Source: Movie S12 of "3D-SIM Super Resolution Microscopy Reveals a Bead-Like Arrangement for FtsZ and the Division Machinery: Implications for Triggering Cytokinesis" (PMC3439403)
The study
The authors use 3D structured illumination and deconvolved wide-field fluorescence microscopy to examine how FtsZ, the tubulin-like protein that forms the Z ring at the bacterial division site, is arranged in Bacillus subtilis and Staphylococcus aureus.

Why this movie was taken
To look at FtsZ in cells that cannot divide. Live B. subtilis SU744 cells carry the temperature-sensitive div-355 mutation in the division gene divIC; earlier work showed that at 45 °C Z rings in this mutant do not constrict and cells become filaments. Cells were kept at 45 °C for 30 min before imaging. Grey signal is FtsZ-GFP, an IPTG-induced second copy made alongside native FtsZ. Imaging is conventional wide-field with deconvolution (OMX Blaze), not super resolution. Single panel; the view appears to be a rotated 3D rendering (not stated). One image every 10 s; the printed clock runs from 0 to 50 s. Scale bar 0.5 µm. The colour bar at lower right is labelled Time.

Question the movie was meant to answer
What does the FtsZ-GFP signal in Z rings do over time, if anything, when division is blocked?

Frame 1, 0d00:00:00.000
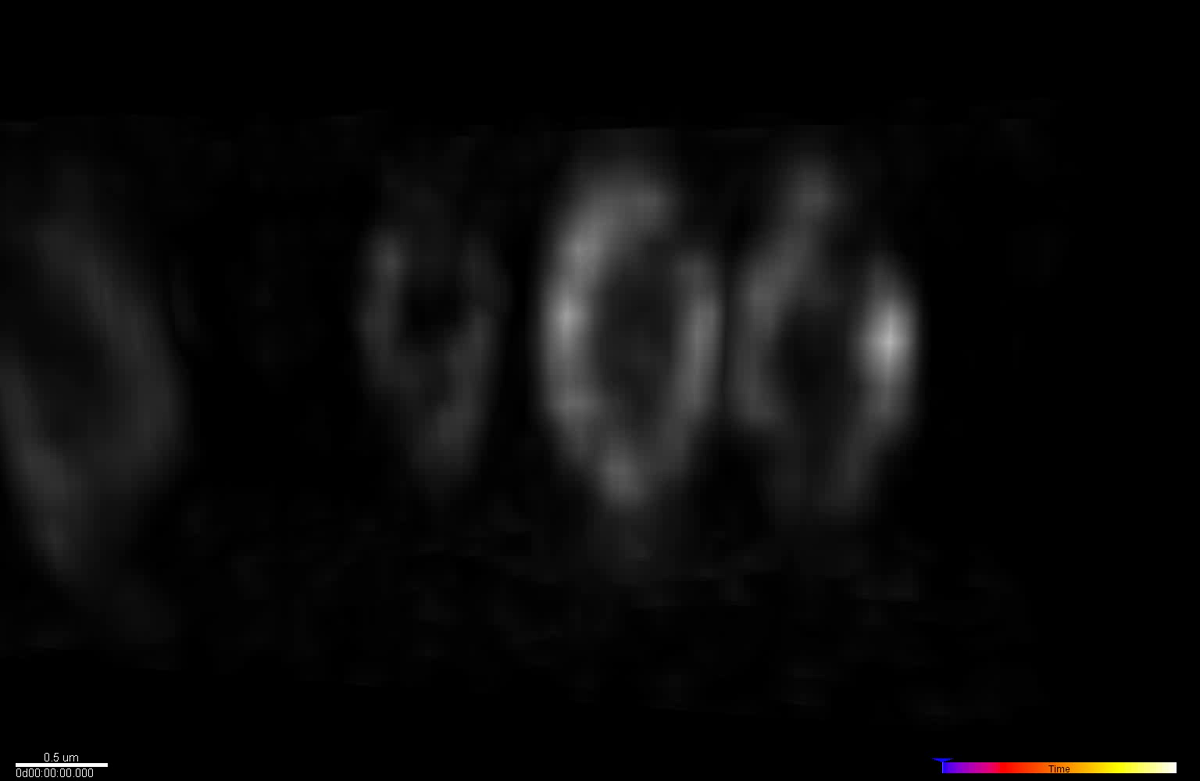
FtsZ assembles into Z rings on the inner face of the membrane in these *B. subtilis* cells, at potential division sites. FtsZ is a GTPase that polymerises into short protofilaments; membrane anchors such as FtsA tether them, and other work shows that subunits exchange with the cytoplasmic pool within seconds (PMC6126333). DivIC normally acts with FtsL and DivIB in the complex that couples this scaffold to septal wall synthesis, so the ring narrows as the septum grows inward. After 30 min at 45 °C, the div-355 defect should have blocked that step while leaving Z rings in place. The experiment therefore asks whether FtsZ can still rearrange without constriction.

At time zero, assembled rings persist: FtsZ-GFP outlines four open loops, one cut off by the field edge, with little signal between them. Without a membrane marker, I cannot tell which rings share a filament. FtsZ is unevenly distributed around each ring: the end ring holds a dense patch on its outer flank while other arcs are faint, and its neighbour, the strongest ring, is densest along the flank and upper shoulder facing the small ring and has a gap in the upper shoulder facing the end ring. These patches probably contain more or more tightly packed protofilaments, though poorer axial resolution stretches the loops and can dim their upper and lower arcs relative to the flanks. A single frame cannot show whether the pattern is moving.

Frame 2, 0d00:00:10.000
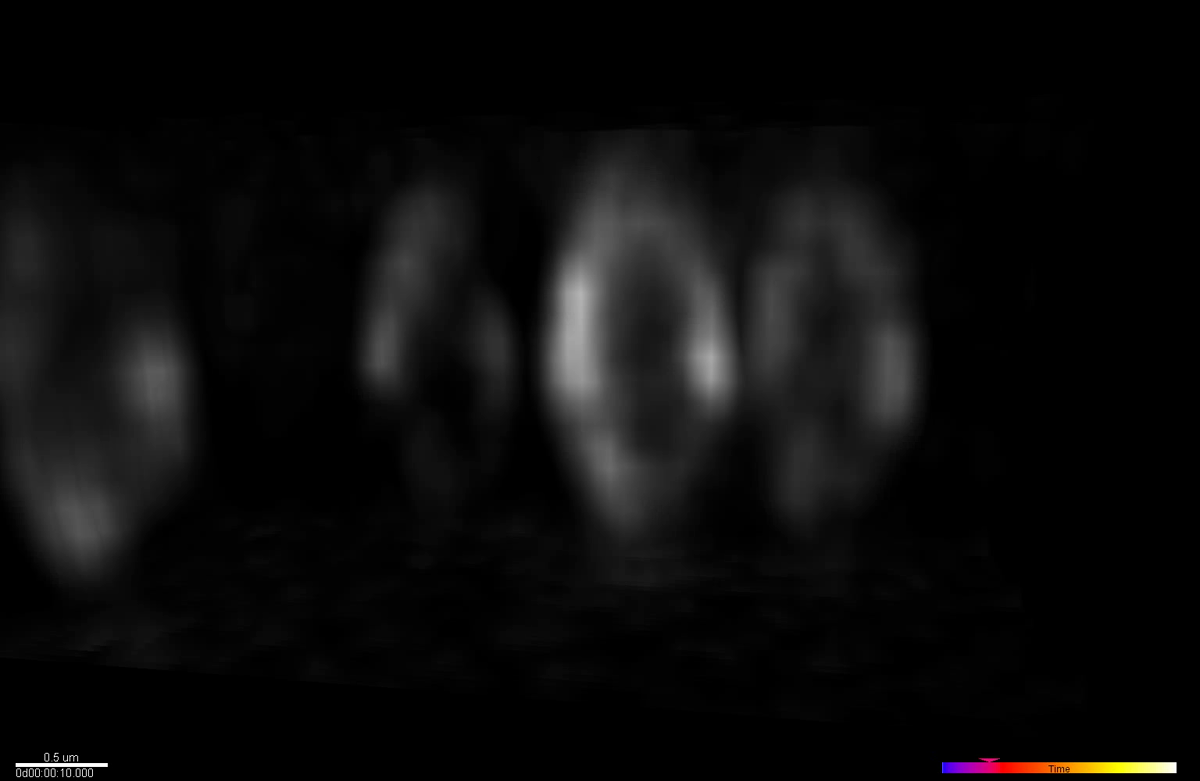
FtsZ has redistributed within the rings in 10 s, while the rings themselves remain open with no clear narrowing. The end ring has lost much of its dense patch without an equal gain in its other arcs, so its total FtsZ-GFP falls by roughly 15%. Over the same interval the strongest ring beside it gained dense stretches on both flanks, and FtsZ partly filled the gap in its upper shoulder, so that ring's total rose by a similar fraction. The ring at the field edge now has two patches, on its inner-facing flank and at its base, where signal was diffuse, and the small ring has gained FtsZ along its upper arc while its lower part faded.

Rings gaining and losing signal at the same time argues against bleaching or a field-wide focus change alone, although small shifts in depth could alter individual arcs. Subunit turnover is a plausible cause: in other work, FtsZ recovers after bleaching with a half-time of about 8 s (PMC6126333), and its filaments treadmill at a median of about 27 nm/s in assembled rings (PMC8079713), or some 300 nm per interval; I have no such values for 45 °C. With frames this far apart, I cannot tell travelling filaments from local loss and reassembly.

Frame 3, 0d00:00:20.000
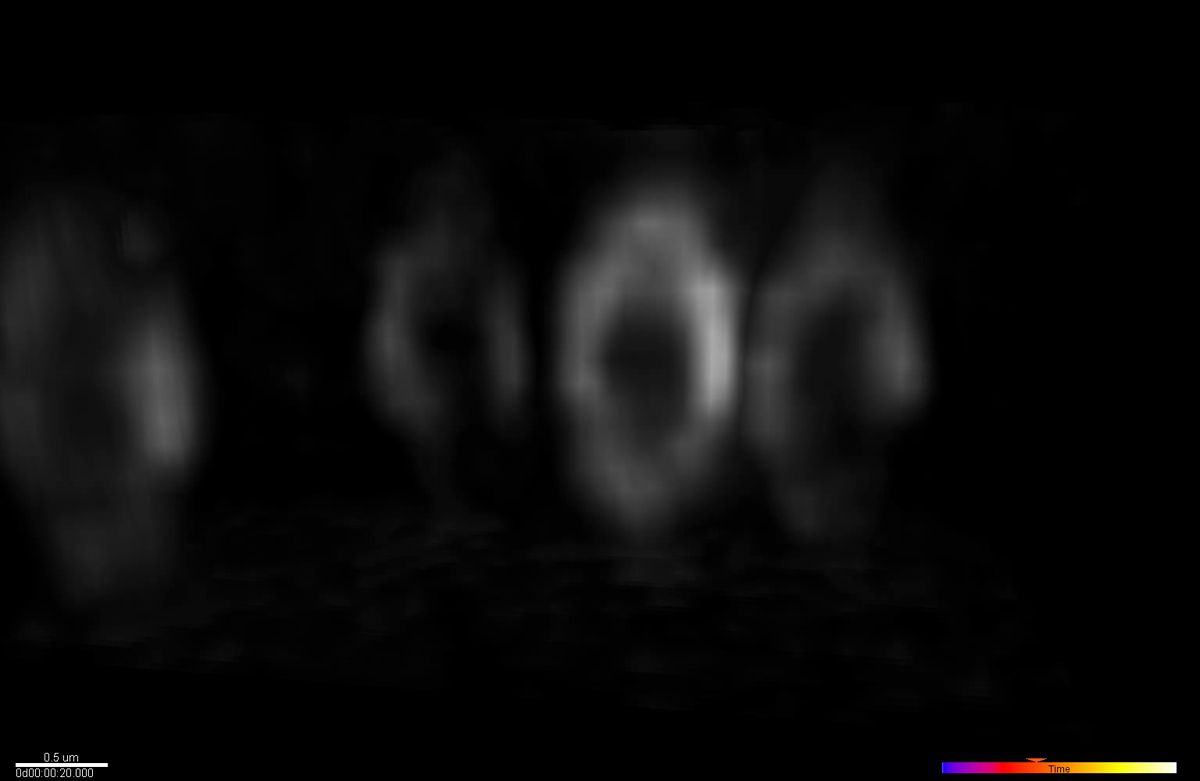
FtsZ keeps remodelling within the rings, and the dense patches prove short-lived. In the strongest ring, the dense stretch on the flank facing the small ring has largely dispersed within 10 s, while the opposite flank has gained a longer patch, extending upward from the earlier spot, and FtsZ has filled the upper arc. The edge ring loses its basal patch but keeps a longer one on its inner-facing flank. The small ring's upper arc fades as its flanks become more even, and the end ring's outer patch weakens.

Opposite changes within one ring strengthen the case against uniform bleaching, though a slight tilt could contribute. The likely cause is GTP-driven filament turnover, with subunits lost from one arc and added at another; the lengthening patch would also fit treadmilling. The strongest ring's opening looks smaller mainly because its upper arc filled in; its outer outline shows no clear narrowing. FtsZ thus appears to rearrange without detectable constriction.

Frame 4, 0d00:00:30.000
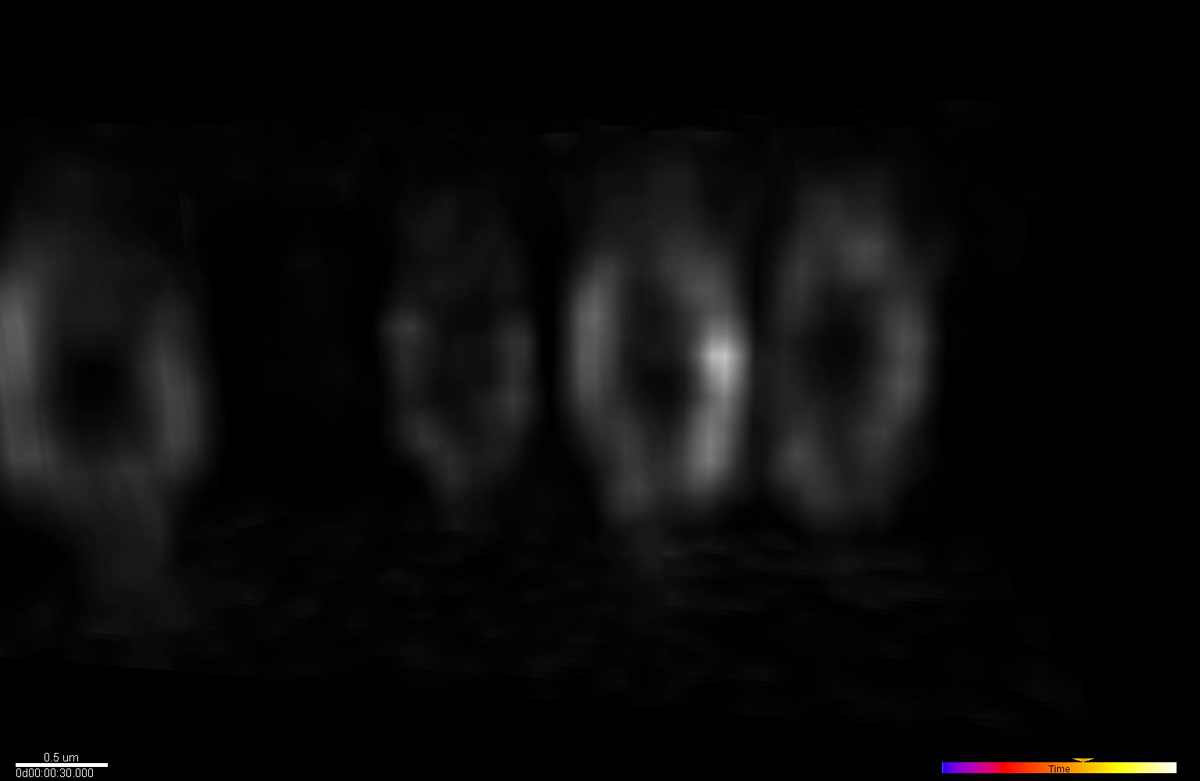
FtsZ is still redistributing within open rings, and the arc that filled earlier has now emptied. The strongest ring carries about a fifth less FtsZ-GFP in total: its upper arc has lost more than half and its base has thinned, while the flank facing the small ring holds its level and so stands out against the depleted arcs beside it. The opposite flank keeps its patch, now concentrated into a compact focus with a tail reaching farther toward the base. The end ring gains small patches in its upper arc and near its base, and FtsZ in the edge ring builds up on the outer flank as the inner-facing one weakens.

That tail grows opposite to the earlier upward extension, which weakens the idea of one steadily travelling patch. Filaments treadmilling both ways, as known from other work, or local loss and reassembly would fit. A focus change may contribute to the lost arcs in the strongest ring, although the end ring gained signal in its upper arc and base over the same interval. Outer outlines show no consistent narrowing, so FtsZ remodelling needs no visible constriction over these 30 s.

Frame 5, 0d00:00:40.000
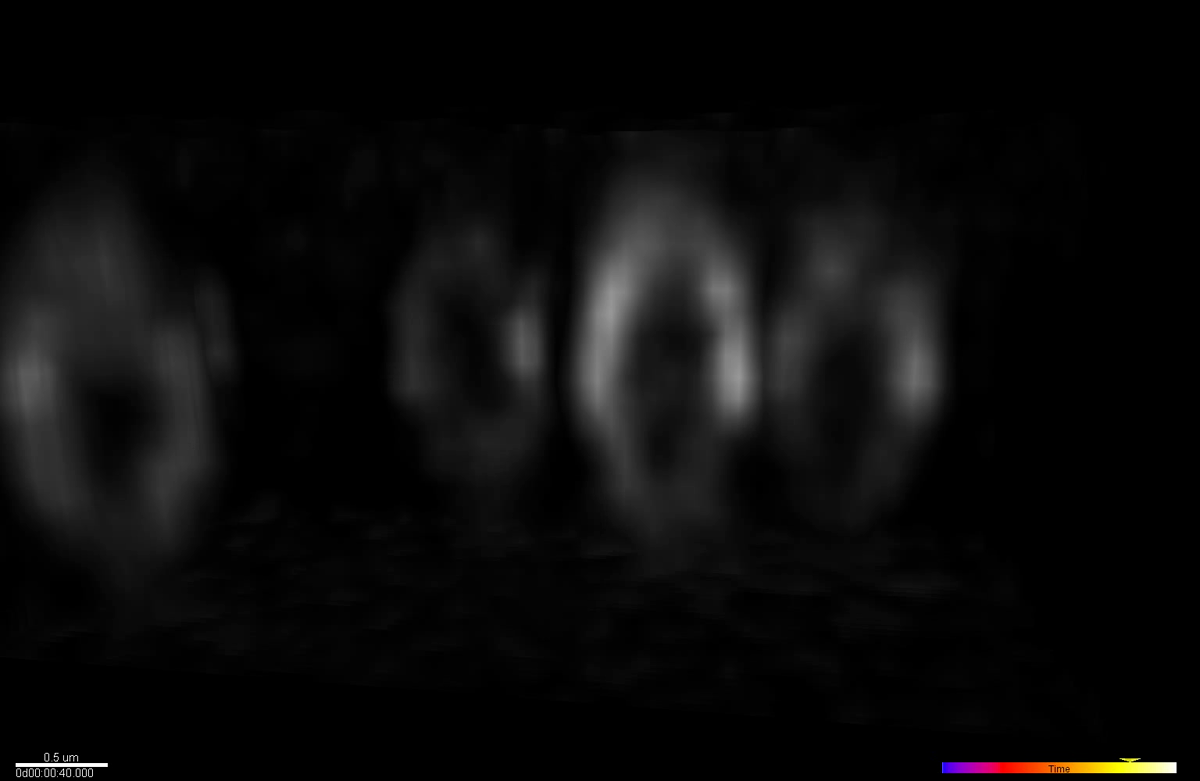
FtsZ keeps rearranging without a detectable reduction in ring diameter. In the strongest ring, the compact focus has weakened into two less dense stretches, one nearer the upper arc, and the tail toward the base is largely gone. FtsZ has meanwhile strengthened along the opposite flank and its upper shoulder, and has partly refilled the upper arc that was depleted 10 s ago. The small ring gains a compact patch on the flank facing this ring, and the end ring's outer flank becomes denser as its basal patch fades.

The returning signal shows that such gaps can be temporary, fitting continued subunit exchange and filament reassembly; the split focus could also reflect filaments moving apart, but 10 s sampling cannot establish that. All four rings lost basal signal together, and three gained some at the top, so focus or tilt may explain part of the top-to-base change. It less readily explains patches strengthening on particular flanks. A faint streak beside the edge ring could be separate FtsZ or a rendering effect.

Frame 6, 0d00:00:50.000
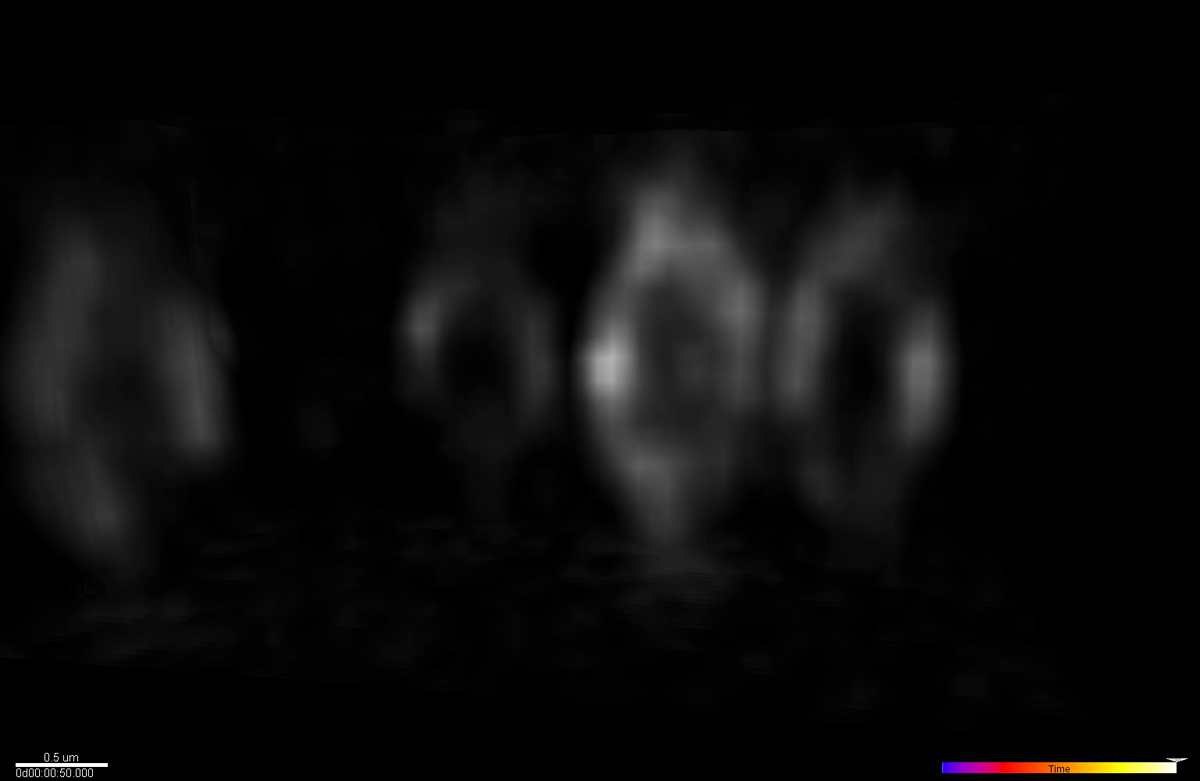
FtsZ is still remodelling the rings at 50 s. In the strongest ring, FtsZ on the flank facing the small ring has condensed from a long stretch into one compact focus, while the opposite flank has lost its densest patch and the upper arc and base have gained signal. The small ring's patch has gone from one flank as another appears on the other, and the end ring keeps its outer patch while FtsZ builds up on the facing flank. In the edge ring, density shifts to the inner-facing flank and toward the base.

These changes differ from ring to ring, so tilt or refocusing alone is a poor explanation; filament turnover, probably with treadmilling, fits better. The strongest ring remains about 1 µm wide, as before. That stability cannot itself demonstrate the block: in fast-growing division-competent *B. subtilis* at 37 °C a septum takes about 15 min to close (PMC8079713), so even a normal ring would probably narrow by only tens of nanometres in 50 s. The block rests on the div-355 phenotype.

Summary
FtsZ polymerises into short, membrane-tethered filaments that form the Z ring. DivIC normally belongs to the complex linking this scaffold to septal wall synthesis; at 45 °C, div-355 should leave rings assembled but unable to constrict.

Four open rings persist from 0 to 50 s while FtsZ-GFP redistributes within them. By 10 s the end ring loses much of its dense patch, and the strongest ring gains dense flanks and a fuller upper shoulder. At 20 s patches disperse and re-form. At 30 s the strongest ring loses about a fifth of its signal, mostly from its upper arc and shoulders, and one flank carries a compact focus; at 40 s the upper arc partly refills, and at 50 s a focus sits on the opposite flank. The other rings change in their own patterns. GTP-driven subunit exchange (half-time about 8 s, PMC6126333) and treadmilling, both known from other work, probably drive this. The strongest ring stays about 1 µm wide, and no ring clearly narrows.

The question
FtsZ remains dynamic: its density changes around intact rings within 10 s, without detectable constriction. The strongest ring shows this best (0 versus 10 s, then 30, 40 and 50 s), because arcs both empty and refill and opposite flanks change differently. In the study's companion movie of SU568 cells at 45 °C, patches in open rings also shift between successive 10 s frames, so heat alone does not freeze FtsZ and the mutant behaves in the same general way. Other work found FtsZ motion unperturbed when penicillin G blocked septal wall synthesis (PMC8079713), which fits.

The movie answers clearly that the signal redistributes, but only partly what this means. Patterns 10 s apart resemble each other no more than patterns 40 s apart, so the rearrangement is faster than the sampling and treadmilling cannot be separated from local exchange. Tilt and focus may contribute to top-to-base changes, and without a fixed-cell control some frame-to-frame flicker could be deconvolution noise. With 50 s of imaging and no membrane marker, the division block itself rests on earlier work. Different views and display settings prevent comparing remodelling rates with the companion movie.

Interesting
1. The end ring's outer flank is its densest side in all six frames, although the patch there loses over a third of its signal by 10 s and partly recovers at 40 and 50 s. A local anchor or stalled septal site might favour assembly there. Low confidence: poor axial resolution favours the flanks over the top and base in every ring, and there are only six time points. Test: image vertically trapped cells every second with FtsA and a wall-synthesis label.

2. The small ring is fainter and looks narrower, about 0.8 µm against 1 µm, yet remodels without narrowing. The scene is probably drawn in perspective, as the companion movies are, and this ring's base sits farther back, so it may simply be more distant; it could also be tilted, hold less FtsZ, or have begun constricting before DivIC failed. Low confidence in any true size difference. Test: measure diameters in the original stacks and follow rings through the temperature shift with a membrane dye.

3. Three rings lie only about 1 µm apart across the view and show broad open faces, so they may belong to cells lying side by side rather than to one filament. Their unsynchronised changes would then come from separate cells. Moderate confidence, given the unknown rotation and depth. Test: add membrane and DNA stains, then compare rings within and between filaments.

